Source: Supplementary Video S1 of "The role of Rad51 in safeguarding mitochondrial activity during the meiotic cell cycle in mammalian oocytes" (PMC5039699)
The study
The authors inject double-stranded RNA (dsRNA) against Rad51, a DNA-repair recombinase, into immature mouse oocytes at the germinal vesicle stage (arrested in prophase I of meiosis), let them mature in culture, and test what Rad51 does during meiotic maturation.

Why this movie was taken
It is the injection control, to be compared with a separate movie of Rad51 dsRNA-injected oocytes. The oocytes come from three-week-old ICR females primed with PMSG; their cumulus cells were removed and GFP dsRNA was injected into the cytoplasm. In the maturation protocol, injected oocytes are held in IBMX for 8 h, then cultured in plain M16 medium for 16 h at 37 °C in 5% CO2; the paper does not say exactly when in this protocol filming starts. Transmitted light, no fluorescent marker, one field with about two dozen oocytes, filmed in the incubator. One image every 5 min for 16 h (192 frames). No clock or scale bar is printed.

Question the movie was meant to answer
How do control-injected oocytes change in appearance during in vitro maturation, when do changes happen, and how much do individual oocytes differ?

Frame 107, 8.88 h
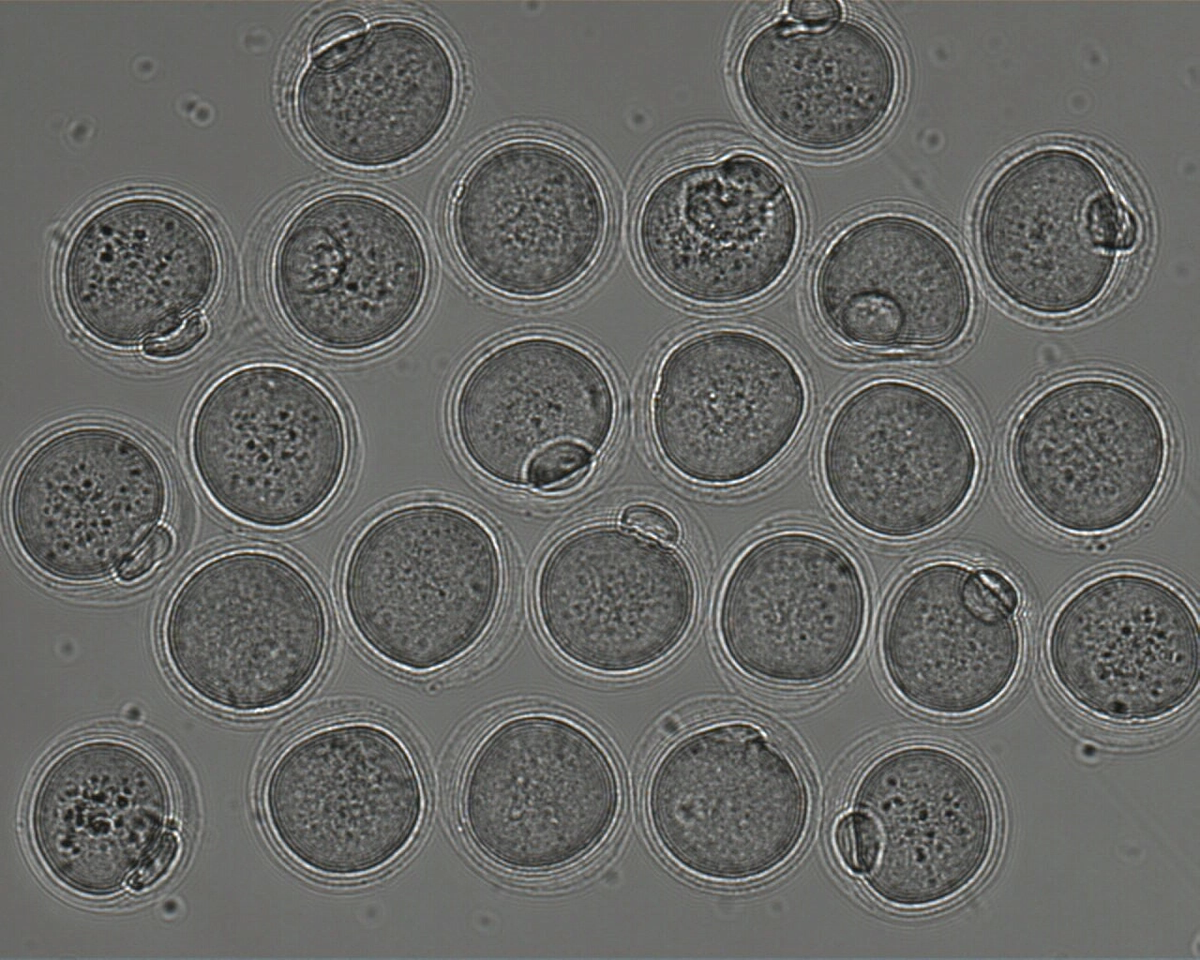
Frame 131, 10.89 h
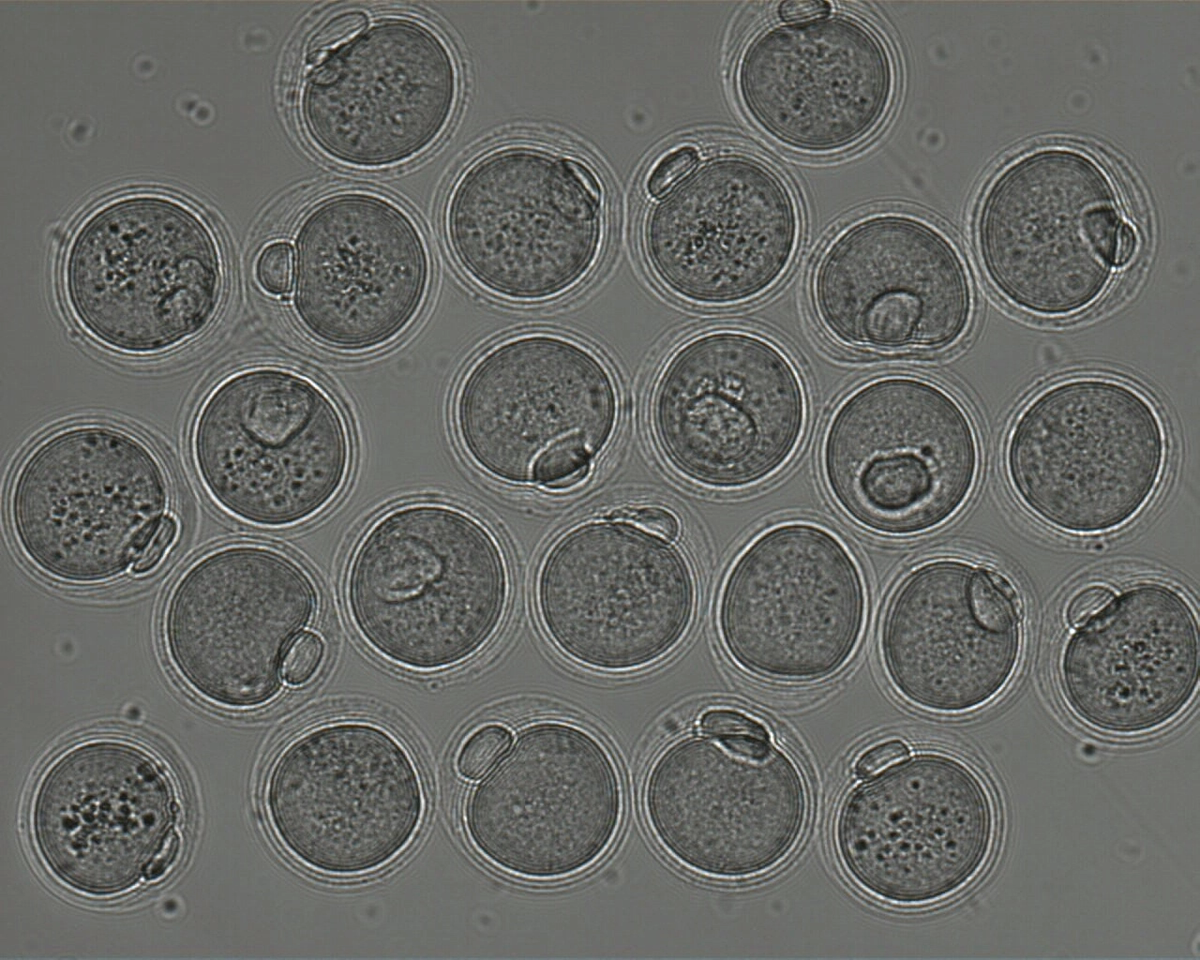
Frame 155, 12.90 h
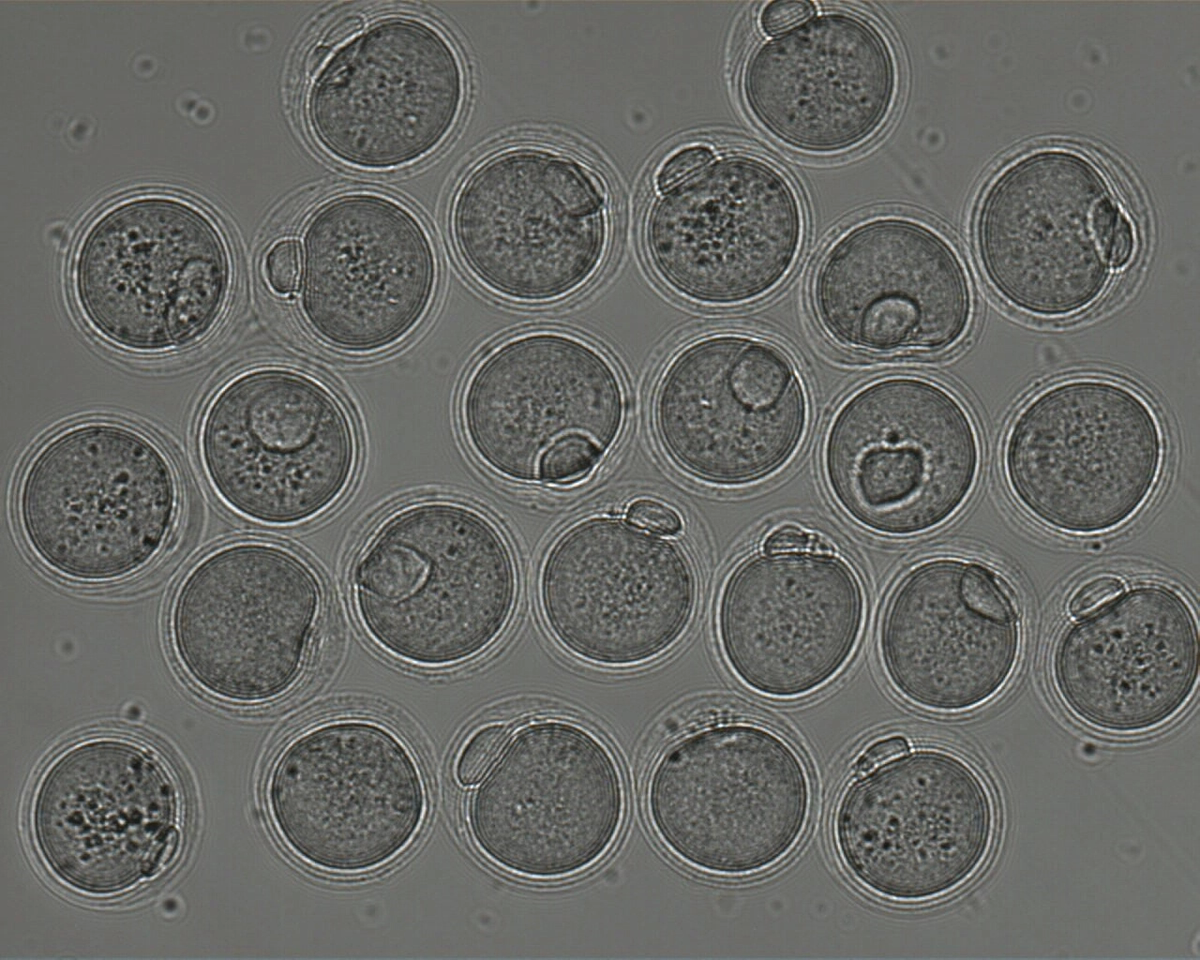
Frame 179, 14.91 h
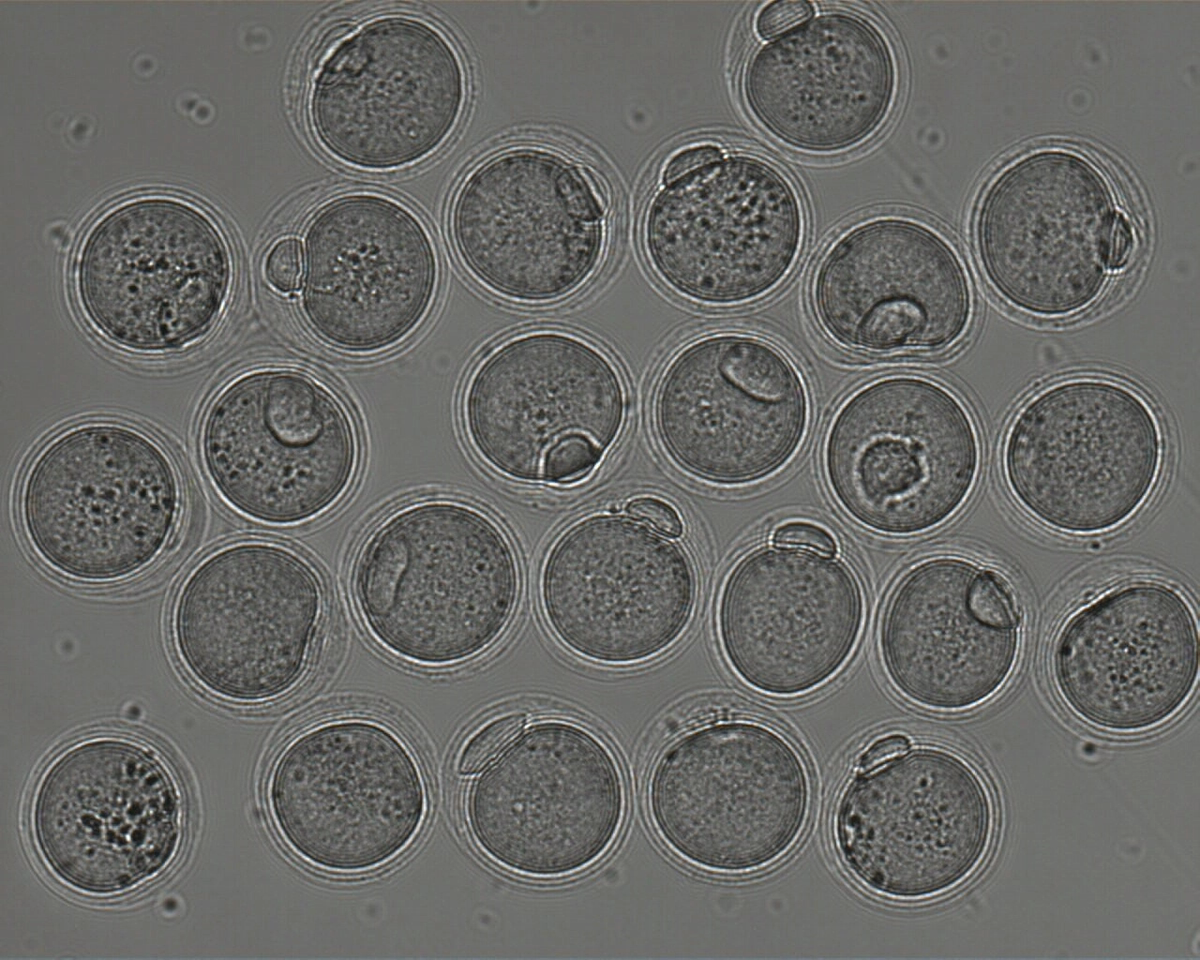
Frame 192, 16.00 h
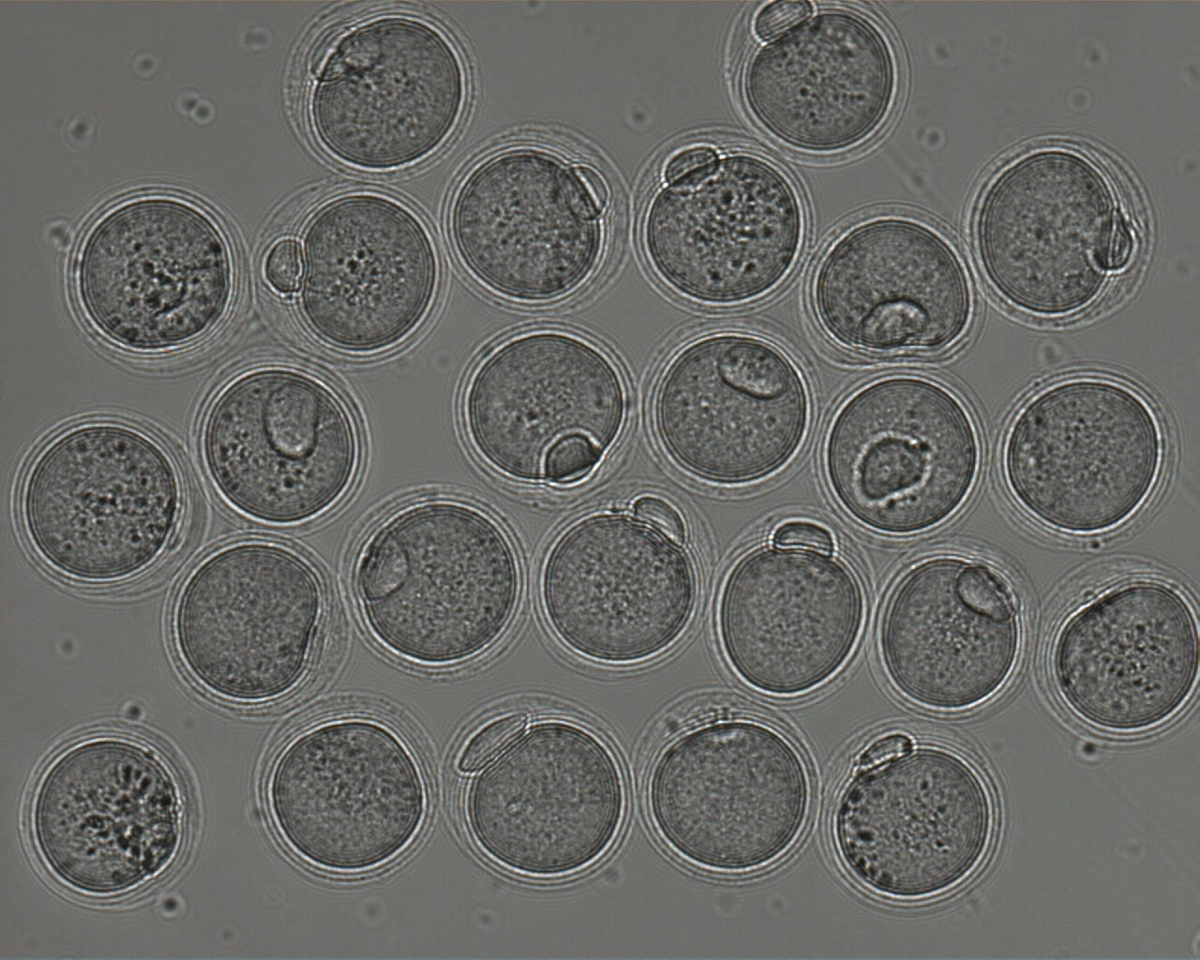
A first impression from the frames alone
An oocyte without a visible polar body shows division-like cytoplasmic churning, as if it entered anaphase without completing cytokinesis. Seen: per the notes, its granules begin rearranging at about 7.5 h and its outline gains a shoulder by 8.7 h, while neighbours divide. No body is distinct in any later sheet, and the churning continues for hours instead of settling over about an hour as in dividing cells. The other undivided oocyte, at the far right, stays quiet. Inference: CDK1 activity may have fallen, freeing cortical and cytoplasmic actomyosin, while furrow or body formation failed or was resorbed. This separates the meiotic clock from its visible readout and would make polar body counts mix two kinds of failure. A body hidden above or below the egg, or injection damage, could look similar.

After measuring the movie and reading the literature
Undivided egg streams for hours without dividing
One control mouse egg of 25 made no polar body, yet its contents flowed in an orderly stream for about five hours from the time its neighbours divided; this looks more like a prolonged pre-division state than a failed division, but its chromosomes were not imaged.

The test that would decide this, imaging chromosomes and cyclin B, cannot be run on the movie. What follows is what transmitted light allows.

In this control field 23 of 25 oocytes divide. The two that do not behave differently. The second oocyte of the bottom row (E2) streams from about 7-7.5 h; the far-right oocyte (C6) stays quiet. I measured how fast granule texture changes in all 25 cells. All 23 dividers give a sharp burst, peaking at 0.75 or more and staying above half-height for 4-20 frames. E2 climbs from 0.20 to 0.60, crosses half-rise at 7.67 h and stays above it for 61 frames (5.1 h). C6 never exceeds 0.21. The observation is confirmed for one cell.

The motion is orderly. It is a stream with a side vortex, aimed at the shoulder, with mean speed peaking at 0.91 px per 5 min. The shoulder builds slowly, is largest around 9 h and has gone by about 10.8 h. No polar body was seen.

Had E2 entered anaphase? The evidence leans against it. It has no burst. Its outline changes by about 2 px, slowly, whereas CDK1 loss in meiosis I is known to drive protrusion. Its flow keeps pointing to the shoulder without clear reversal, and comparable directed flow precedes division in 5 of 11 dividers tested. I therefore favour a polarised oocyte held in metaphase I, at about 60%.

Several measurements cut the other way. Only 5 of 23 dividers show clear streaming before their burst, and none reaches E2's level; E2's fastest flow also exceeds that of every pre-burst neighbour measured. Reversal after the burst was seen in only 6 of 11 dividers, so its absence in E2 says little. In meiosis II, flow does not reverse when the furrow is blocked. A furrowless anaphase stays possible, at about 25%.

In Video S2 at least two of 20 Rad51-depleted oocytes without a polar body (b, g) move for hours without a burst, one also gathering its granules on one side; at least two others stay quiet. The authors mention such streaming for the treated group and report 8.51% undivided controls, but no text passage read or figure opened follows this cell. Earlier work from the laboratory also treats streaming in arrested oocytes.

What is left as new is small: one undivided control cell, measured against its siblings. It hints that 'undivided' covers both streaming and quiet cells, with one example of each.

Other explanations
1. Anaphase onset (CDK1 fall) without a furrow, the first reader's reading, about 25%. For: timing inside the neighbours' 6.8-11.0 h window; transient shoulder; flow stronger than any pre-burst neighbour; in meiosis II, flow stays metaphase-like when the furrow is blocked, so lack of reversal cannot exclude a furrowless anaphase. Against: no burst (0 in E2, 23 of 23 dividers); CDK1 inactivation in meiosis I drives a protrusion even with proteolysis blocked, while E2's outline changes by about 2 px. Decisive test (chromosomes, cyclin B) cannot be run.

2. Polar body hidden above or below, or quickly resorbed, about 7%. For: one focal plane. Against: overlying bodies are visible in C3, C5, B5 and D2; no new edge and no sudden jump in E2. The edge measure missed C2; area change (0.98) lies within the dividers' 0.89-1.05 and does not discriminate.

3. Injection damage or abnormal cytoplasm, about 7%. For: injected, no uninjected control. Against: intact outline and organised flow. Could be an upstream cause of arrest.

4. Drift or focus artefact, about 1%. Against: ring registration, C6 flat, vortex confined to the cell.

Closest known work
Nearest: PMC5039699 (source, opened), S2 legend: streaming in undivided oocytes, in Rad51-silenced cells, unmeasured. Left as new: one control-injected undivided cell measured against 23 dividing siblings and one quiet undivided sibling, with flow direction and transient shoulder.
PMC3747264 (opened; same laboratory and microscope): Txnip RNAi; controls stream fast, MI-arrested oocytes show retarded streaming; 18.75% and 23.7% of control and buffer-injected oocytes stay MI. In the passages read, no undivided control is followed.
PMC4966953 (opened): mouse metaphase II streaming by PIV, central flow toward the actin cap; same geometry, different stage.
PMC8448345 (opened): flow reverses at anaphase II but stays metaphase-like when the furrow is blocked; different division.
PMC6168559 (opened): CDK1 inactivation triggers protrusion in meiosis I; nearest to the first reader's mechanism, drug-induced.
PMC9993042 (abstract only): actin polarisation of the cortex in late metaphase I.

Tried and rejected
First registration script failed, replaced by a check. First S2 run ran out of memory, redone in a check. Whole-pixel PIV was too coarse; subpixel PIV resolved the vortex. Area loss rejected as a sign of a hidden body (dividers 0.89-1.05). Edge measure kept only as weak support (C2 fell). The claim that E2 matches its neighbours' pre-burst level was withdrawn: 0 of 23 reach 0.55. Flow reversal was downgraded: seen in only 6 of 11 dividers. S2 focus changes after the start and cells were not scored blind. A search for the original Arp2/3 streaming paper did not return it.

